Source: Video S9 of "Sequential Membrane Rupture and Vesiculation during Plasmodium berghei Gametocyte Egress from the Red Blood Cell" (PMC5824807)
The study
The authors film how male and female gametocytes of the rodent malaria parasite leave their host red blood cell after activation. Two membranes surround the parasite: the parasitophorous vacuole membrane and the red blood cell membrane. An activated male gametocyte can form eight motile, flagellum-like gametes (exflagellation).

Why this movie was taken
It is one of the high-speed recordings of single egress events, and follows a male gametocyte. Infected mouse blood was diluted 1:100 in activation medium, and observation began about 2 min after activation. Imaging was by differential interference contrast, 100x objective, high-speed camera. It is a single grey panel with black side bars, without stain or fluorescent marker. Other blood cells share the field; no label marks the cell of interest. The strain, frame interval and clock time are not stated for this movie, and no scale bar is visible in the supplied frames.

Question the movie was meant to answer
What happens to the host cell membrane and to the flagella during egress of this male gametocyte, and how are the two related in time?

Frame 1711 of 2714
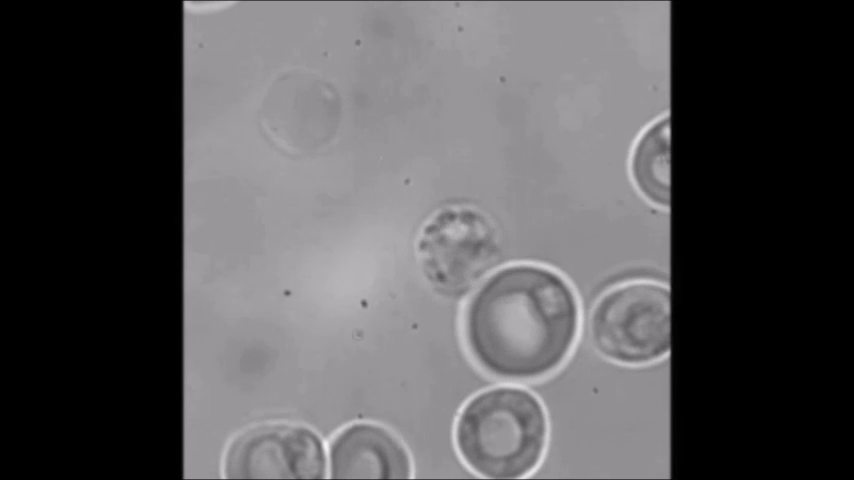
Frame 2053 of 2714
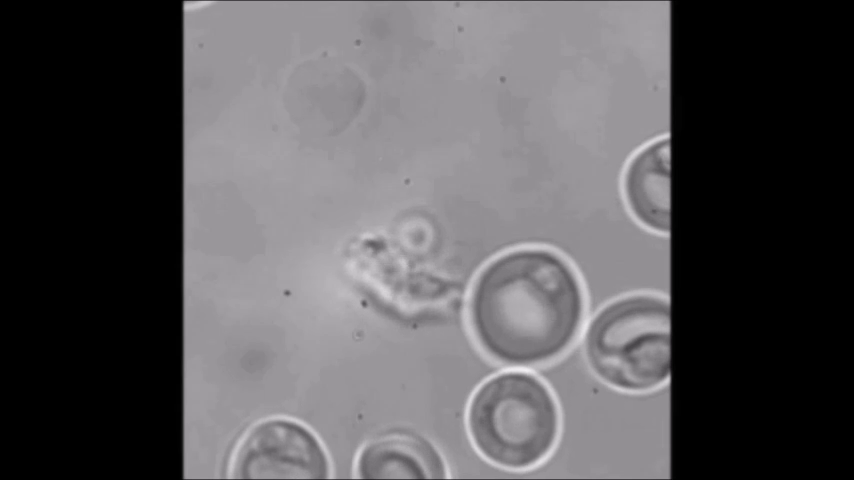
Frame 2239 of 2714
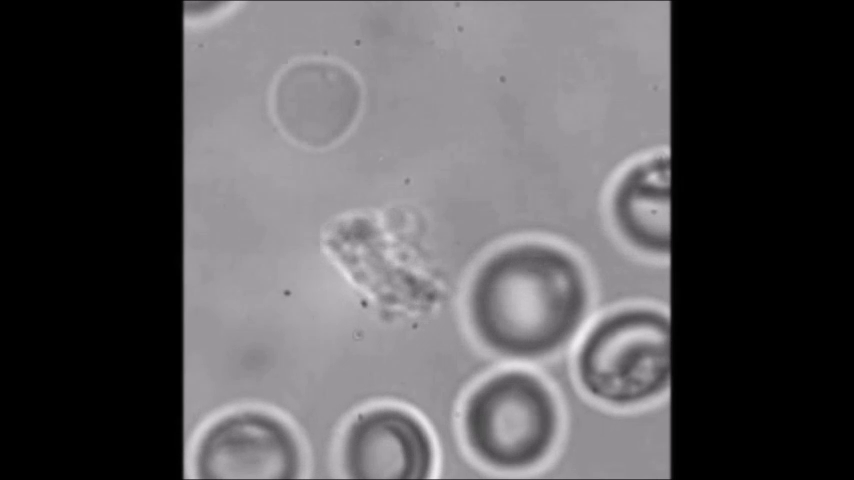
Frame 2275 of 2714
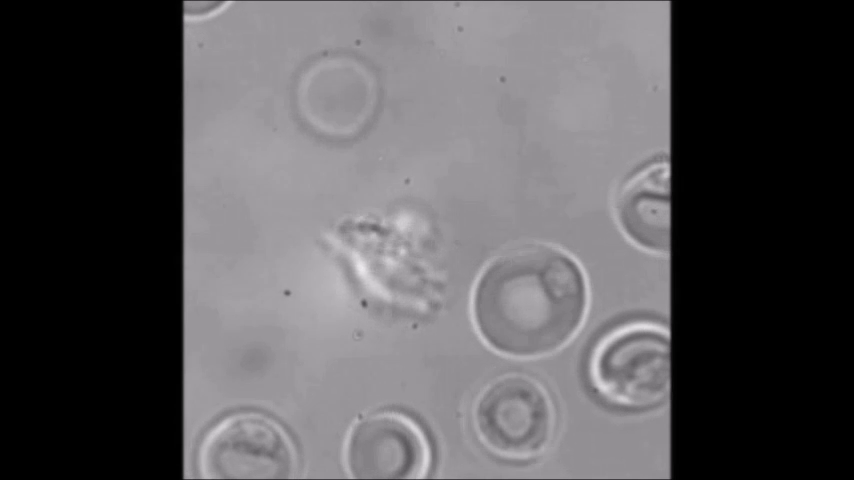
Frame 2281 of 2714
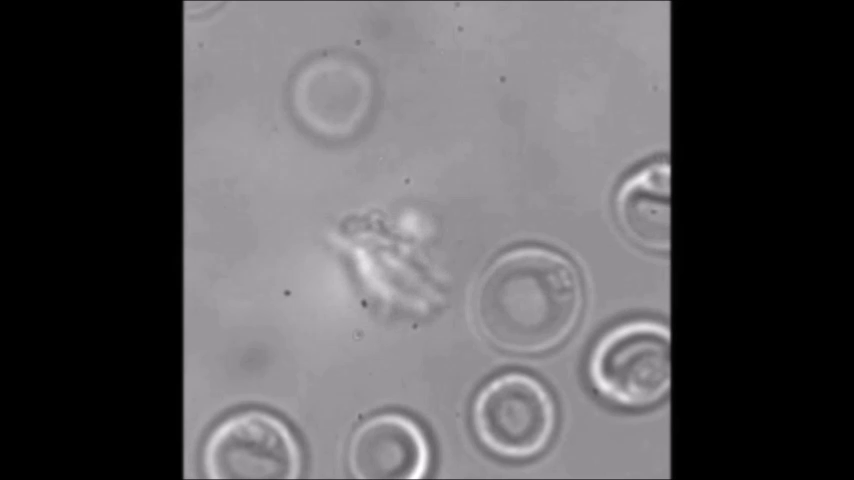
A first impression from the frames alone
The parasite elongates one way after losing its envelope, as if stored elastic stress is released without beating. Seen: the round cell becomes angular by about frames 1860 to 1870. By about 1938 it is roughly one and a half times as long as it was wide. The end near the larger red cell stays in place while the far end moves away, and the shape then holds for hundreds of frames with no oscillation in the samples. Established: axonemes are built coiled inside a cell shorter than they are. Inference: losing a confining membrane could let bent, non-beating axonemes straighten and stretch the body, giving passive mechanical recoil separate from motility. Alternatives are spreading or sticking to the glass, pulling by the red cell, or collapse of a dying parasite.

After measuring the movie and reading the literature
Freed male malaria parasite lengthens, cause unproven
In one abnormal escape event a male malaria parasite changes from round to elongated shortly after its host-cell envelope opens, but the movie cannot show that stored elastic stress drives this, and the shape does not then stay fixed.

The tests that would show elastic recoil, labelled axonemes, labelled host membrane and immotile mutants, cannot be run on this movie. What follows rests on one unlabelled, abnormal cell (1 of 1 in S9; 0 of 4 other males opened).

The first reader saw the freed male lengthen to one side and proposed that bent, non-beating axonemes had recoiled. The lengthening is there, but smaller and less simple. The swollen round cell collapses at about frames 1821-1836, contracts slightly and becomes angular by about 1871. Its far tip then moves away from the red cell in a step between about 1876 and 1916. Tip-to-tip length by eye goes from 71 to 92 px by 1941 and 98 px by 2091, a factor of 1.3 to 1.4. The automatic outline, blurred by halo and vesicle, gives about 1.2, no consistent rise in aspect ratio and a quarter more projected area. A vesicle appears and a bright lower rim strengthens as the tip moves, so shedding of membrane and rolling may contribute.

The motionless, held shape is not supported. It is steady for about 125 frames, then the outline extends again as the cell leaves the red cell, turns, shortens and bears finger-like processes. Frame-to-frame change exceeds the red cell's but is close to its level before opening. Vigorous beating is absent; slow flagella, which the authors report, are neither shown nor excluded by my measurement.

Recoil remains possible. Against it, the stretch begins about 45-55 frames after the envelope gives way, and an exponential wins for one measure and loses for another. Three other males stay roundish and the fourth was already oval, though they beat actively and are imperfect controls. One female without axonemes stays round, which fits recoil but also other sex differences. The red cell drifts broadly with its neighbours, and the body does not shorten on separation, so pulling is not the main cause. Glass contact is untestable.

I favour a mixed, ordinary shape change of an abnormal male, with membrane retraction, rolling and perhaps slow axonemes re-orienting (about 45%, untested), over passive recoil (about 18%). PMC10309588 describes axonemes lying along the membrane and re-orienting when motile, so known biology offers a route. The source paper reports the order of events and slow flagella, not the lengthening, and neither Fig. 1 nor Fig. 2 shows this cell. This is a weak lead from one cell.

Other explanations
1. Passive axoneme recoil, the first reader's idea (about 18%). For: axonemes are known to lie coiled in the cell; lengthening follows opening; the one female stays round, which sex differences of other kinds also explain; tip distance fits a delayed exponential marginally better. Against: delay with slight contraction first; area grows; left edge fits a sigmoid better; 0 of 4 other males repeat it, though those beat actively and so are imperfect controls. A rough estimate from general mechanics, not measured, gives milliseconds for a free axoneme in water; damping or a second release step could still slow it. 
2. Red cell pulling or adhesion (about 15%). For: near tip held until about 2041, with a tapered tip. Against: the big red cell drifts broadly with its neighbours (y shift -13 versus -7 and -12 px, 1861 to 1941) while the far tip moves about 45 px left; no shortening on separation. 
3. Glass adhesion or spreading (about 12%). For: area rises. Against: the body later turns. Not testable here. 
4. Height change or rolling alone, or collapse of a dying cell (about 10%). For: the rim brightens as the tip moves. Against: whole-frame focus jumps begin only after about 2236.

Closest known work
Nearest: PMC10309588 (opened, passages): says that immotile axonemes first lie parallel to the microgametocyte membrane and re-orient perpendicular to it on becoming motile, and that Δrsp9 flagella protrude only partly. Same: a male with axonemes that do not beat normally. Differs: no live lengthening kinetics in the passages read. 
PMC5824807 (opened, source): same movie, order of events and slow flagella; lengthening not described. 
PMC8853644 (opened, passages): live P. falciparum, axonemes coiled around the body, falciform-to-round change before emergence. Differs: rounding, not lengthening after egress. 
PMC10719364 (opened, but a word search for elastic, straight, uncoil, mechanical, rigid and tension gave no passages): abstract describes axonemes coiling around the nucleus. 
PMC11933671, PMC7368081 (search results only, not opened): kinases and axonemes. 
Left as new: only the delayed lengthening in this one cell. Seven searches found no paper on passive elastic lengthening of a freed male.

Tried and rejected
Needed tests that cannot be run here: axoneme label, membrane label, immotile and axoneme-less mutants, non-adhesive chamber, full frame rate (files hold every 5th frame), and a second male with the same order of events. The first outline was confused by the red-cell halo and the second was clipped at the left; both replaced in a check. Aspect ratio with the vesicle removed was unstable. Exponential versus sigmoid fitting was undecided. Towing by the red cell was not supported as the main cause. No whole-frame jump or splice was found between 1800 and 2230. The activity test has a weakness: it finds S5 beating at its peak but not once that cell leaves focus.

